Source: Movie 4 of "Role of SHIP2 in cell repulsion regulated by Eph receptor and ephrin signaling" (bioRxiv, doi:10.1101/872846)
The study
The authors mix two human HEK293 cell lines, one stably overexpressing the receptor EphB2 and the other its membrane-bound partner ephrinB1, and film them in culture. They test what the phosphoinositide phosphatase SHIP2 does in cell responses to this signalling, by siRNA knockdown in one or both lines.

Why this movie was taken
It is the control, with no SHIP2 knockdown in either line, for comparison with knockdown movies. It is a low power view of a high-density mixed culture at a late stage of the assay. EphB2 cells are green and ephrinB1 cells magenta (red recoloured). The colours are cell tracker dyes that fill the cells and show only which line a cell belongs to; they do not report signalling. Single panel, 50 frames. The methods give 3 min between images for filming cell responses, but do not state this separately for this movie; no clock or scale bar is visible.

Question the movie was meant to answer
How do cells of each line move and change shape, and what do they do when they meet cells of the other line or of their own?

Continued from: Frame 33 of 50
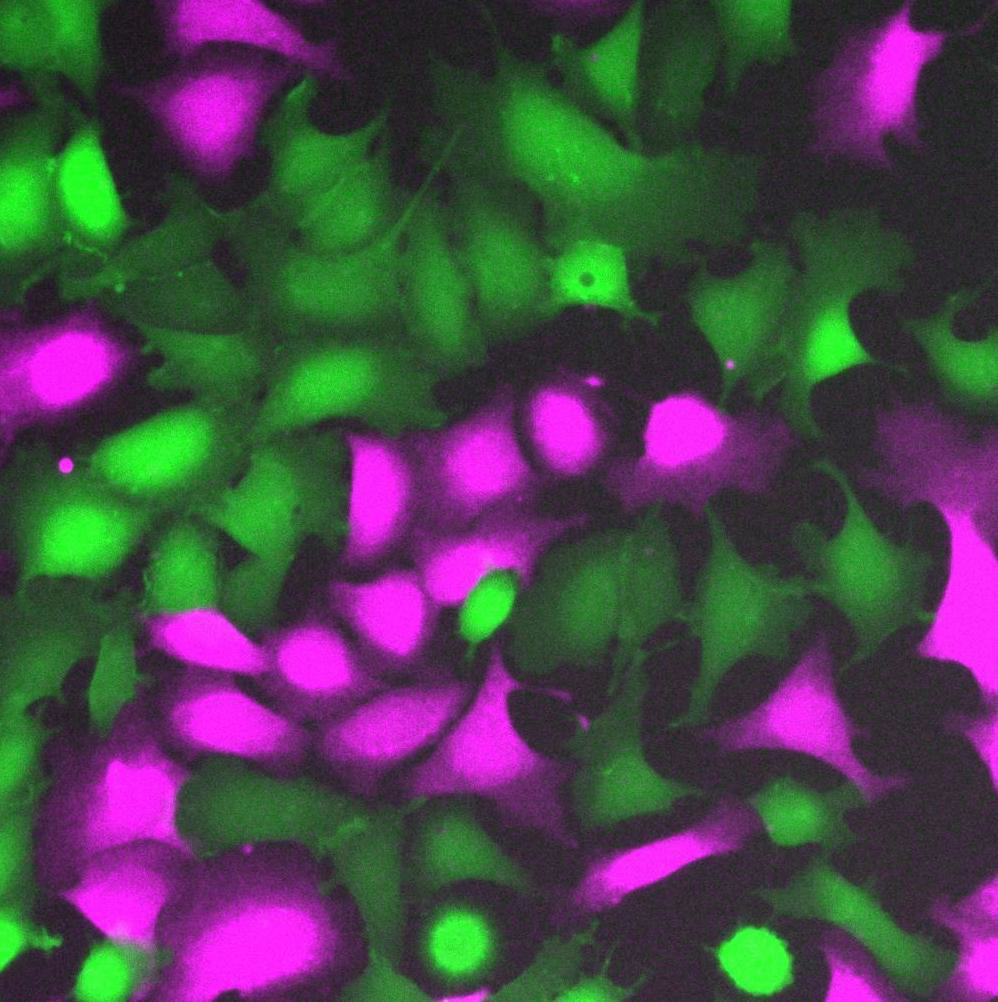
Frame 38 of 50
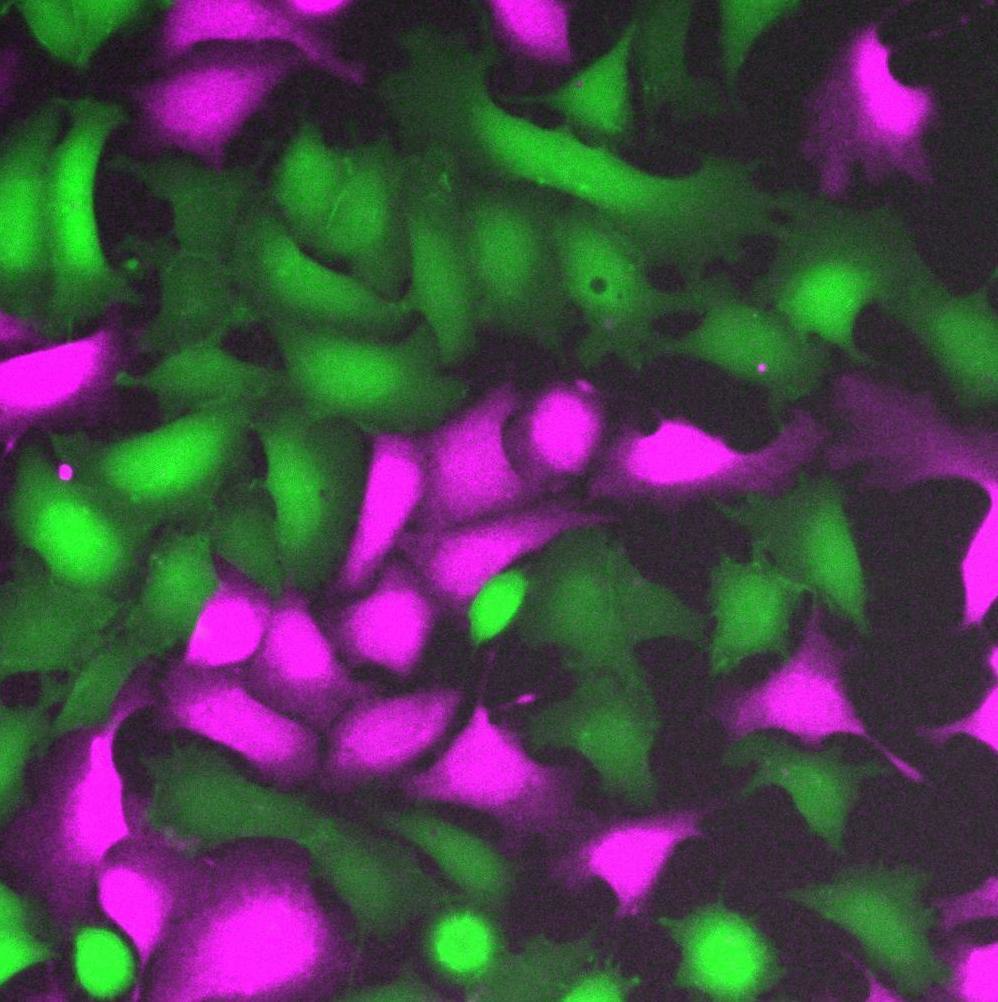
The ephrinB1 cluster closes a gap on its outer side while the EphB2 sheet outside spreads slightly, which sharpens the boundary locally. One ephrinB1 cell extends its tail along the EphB2 lamella and reaches its cluster mates, as another draws in its outer point and packs against its neighbour. Like-to-like adhesion and cortical tension probably drive this closure.

Lower down, a broad heterotypic border fails: the ephrinB1 cell narrows first while still in contact, then a gap opens and the EphB2 edge is left ragged. That order fits reverse signalling or tension within the ephrinB1 cell. Below it, an EphB2 cell that had overlapped ephrinB1 cells with a thin lamella withdraws it and rounds up, which fits forward signalling, though early mitosis is possible. The ephrinB1 spindle also shortens away from its EphB2 neighbour, which rounds slightly and then respreads.

The vacuolated EphB2 cell has recovered fully, sending spiky lamella into the gap facing the cluster. The first EphB2 sphere, round since about frame 14, sprouts protrusions and starts to respread without dividing, so mitosis now looks unlikely there; the second stays round.

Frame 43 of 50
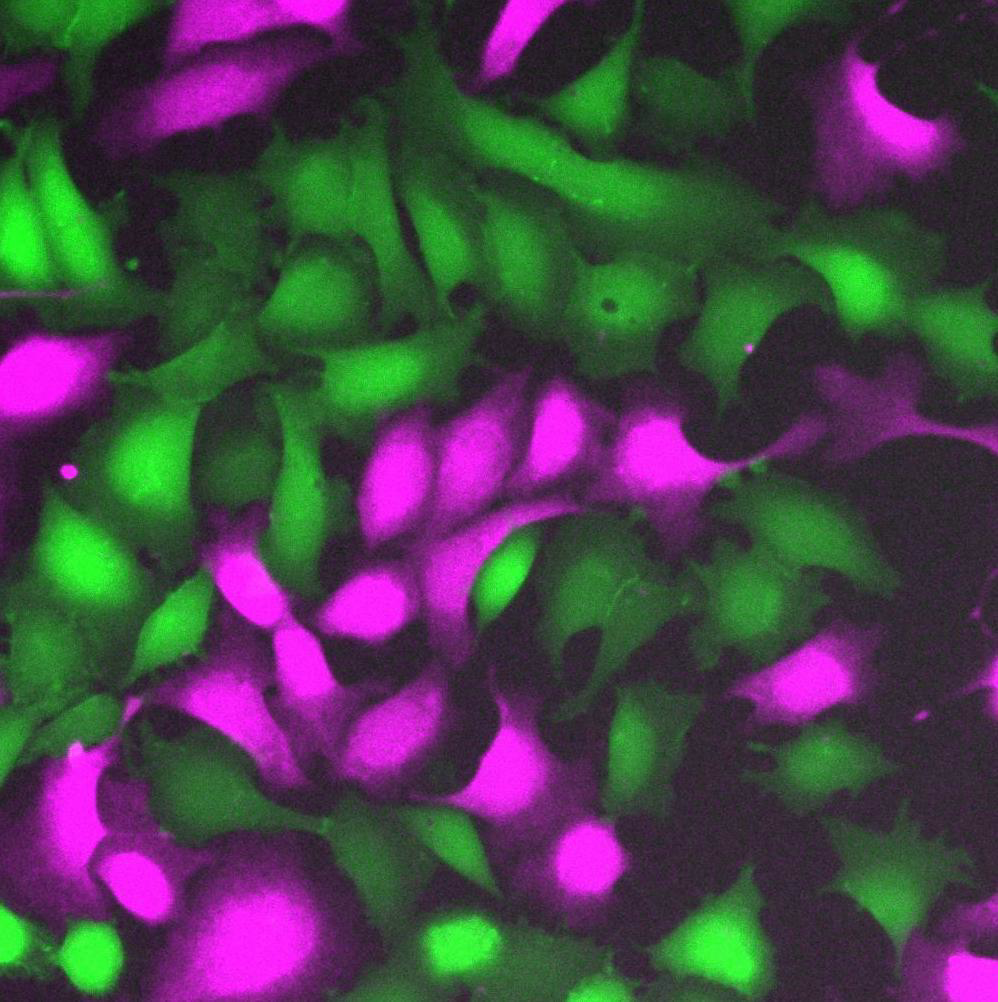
The ephrinB1 cluster opens up while some of its junctions hold: cell-free gaps within it grow from roughly 5% to 15% of its area. Two cells that lay side by side at the cluster's edge slide into an end-to-end chain as the outer one elongates and pushes a lamella between EphB2 cells; their junction narrows but holds, so adhesion withstands the pull. The EphB2 cell beside the outer one keeps its shape at first, then compacts into a spindle, opening a gap behind it. Forward signalling fits that order, though mechanical pushing could contribute.

Below the cluster, a pointed ephrinB1 cell pulls in its tail and rounds up against the lamella of another ephrinB1 cell. On the cluster's flank, an ephrinB1 arm grows down beside the EphB2 cell that has repeatedly contracted there, and that cell stays in place. EphB2 cells on the far side spread and rejoin one another.

The second EphB2 sphere, round since about frame 32, has just become oblong, which could be respreading or early anaphase; no daughters are visible. The first sphere goes on spreading into a wedge.

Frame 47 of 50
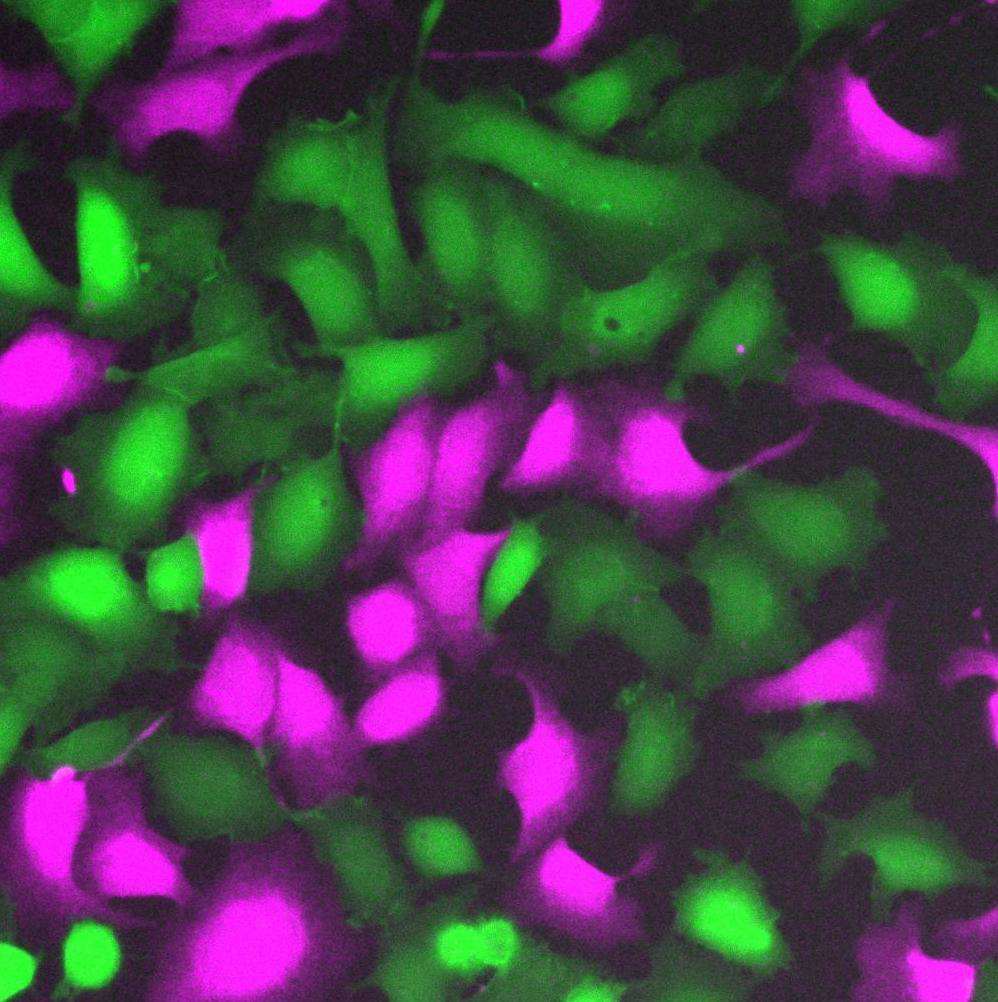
The second EphB2 sphere divides, so its rounding, about 12 frames earlier, was mitotic rather than a repulsion response. In the interval after becoming oblong it pinches into two lobes, which remain paired and rounded; the cytokinetic furrow forms quickly, but a dye that fills the cells cannot show final separation. The first sphere, by contrast, remains one spread cell.

The ephrinB1 cluster loosens further. The end-to-end junction that had seemed to withstand the pull thins and then breaks. Its upper cell shortens into a barrel between two EphB2 cells, which also compact yet press against it along straight borders, while the lower cell stays packed with an ephrinB1 neighbour. Heterotypic contact therefore again fails to guarantee separation, and tension probably overcame like-to-like adhesion.

Below, an EphB2 spindle shortens before the ephrinB1 cell facing it withdraws its point, consistent with bidirectional signalling or mechanical release. The ephrinB1 arm over the EphB2 cell on the cluster's flank thins and retracts, but that cell stays put.

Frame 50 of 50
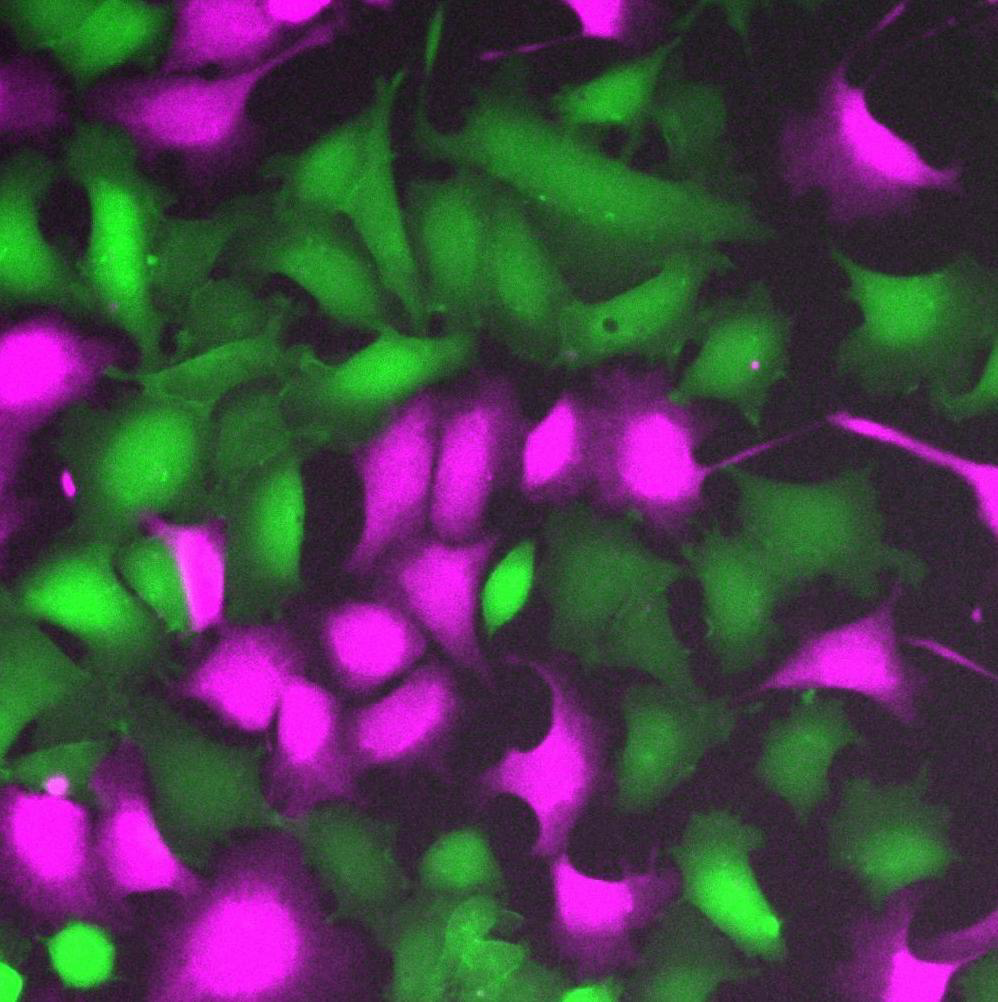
Withdrawal stays abrupt and local to the end. An EphB2 cell beside the ephrinB1 cluster holds its broad shape, then in the last interval draws in the edge facing the cluster and becomes a narrow wedge, leaving a cell-free gap. The ephrinB1 cells opposite hardly move, so this fits forward EphB2 signalling, though slipped adhesions could do the same. Close by, the barrel-shaped ephrinB1 cell narrows against a small EphB2 cell that respreads along their straight border, and the EphB2 cell on the cluster's flank remains a compact spindle.

The two-lobed EphB2 body flattens quickly into two adjoining ruffled lamellae with a seam between them, as daughters do when they re-adhere after mitosis. This supports the division, although whether the bridge between them has been cut cannot be seen.

Within the cluster, ephrinB1 cells stay grouped while slits open between some. With SHIP2 present, both lines thus keep contracting and respreading: repulsion appears selective, cohesion reversible and sorting incomplete.

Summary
In this assay, EphB2 on one HEK293 line meets membrane-bound ephrinB1 on the other. In other work, binding signals into both cells; repulsion is strong between the lines, weak within each, and drives sorting (PMC5550979).

The lines are already partly segregated at frame 1. If the 3 min interval applies, the movie lasts about 147 min. Cells of both lines repeatedly withdraw edges and respread. By frame 4 (about 9 min), an EphB2 and an ephrinB1 cell that touched have parted. By frame 15 (about 42 min), a small enclosed EphB2 cell and its ephrinB1 neighbours have drawn apart. By frame 29 (about 84 min), withdrawal occurs on both sides of another border. The ephrinB1 cluster stays compact until about frame 38 (111 min), then loosens; by frame 50, slits separate some of its cells, so sorting remains incomplete.

Two EphB2 spheres have different fates. One is round from about frame 14 to 36, then respreads as one cell. The other rounds by frame 32 and divides at frame 44, about 36 min later.

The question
Partly answered. EphB2 cells form a spread, spiky-edged sheet; ephrinB1 cells form compact groups with smoothly curved edges and long tails (frames 1, 38, 50). Both contract abruptly, then often respread. Three EphB2 cells followed from start to end finish only about two to three body widths from where they began.

Meetings between lines have mixed outcomes: withdrawal and gaps (frames 4, 15, 29, 50), but also lasting association, as with an EphB2 cell on the cluster's flank (frames 1–50). The small EphB2 cell enclosed at frame 1 does leave its pocket and lies among EphB2 neighbours by frame 38. Like cells often stay together, yet ephrinB1 cells also part (frames 19, 29, 47), and EphB2 cells contract among their own line. Repulsion is therefore selective. Contact signalling cannot be separated from tension or crowding here. Compared with ephrinB1-knockdown Movie 7, ephrinB1 cells change ground faster here: area overlap after ten frames is about 0.55 versus 0.69, in one field each.

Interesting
1. An EphB2 cell stays spherical from about frame 14 to 36, some 65 min, then respreads without visible division, while another sphere divides after about 36 min. This could be sustained contraction beside a neighbouring ephrinB1 cell, or mitosis that slipped or failed. Identity is clear from frame-by-frame tracking, the cause is unknown. Label chromatin, and compare EphB2 cells cultured alone.

2. The EphB2 cell on the cluster's flank stays compact beside ephrinB1 cells throughout, alternating between round and spindle shapes. In low-density culture, EphB2–ephrinB1 contacts last 25 min on average and 84% end in collapse (PMC5550979). Crowding may block escape, or contact may hold contractility high. The persistence is clear, the cause unknown. Image a RhoA sensor and phospho-EphB2, or laser-ablate the ephrinB1 neighbours and watch for spreading.

3. Retracting ephrinB1 cells leave long tails, some beaded (frames 15, 38, 50), whereas EphB2 edges are mostly spiky. Tail adhesions may release slowly in ephrinB1 cells, or the parental lines may differ. Confidence is moderate in the difference, low in the explanation. Compare each line alone, label paxillin and membrane, and inhibit ROCK.

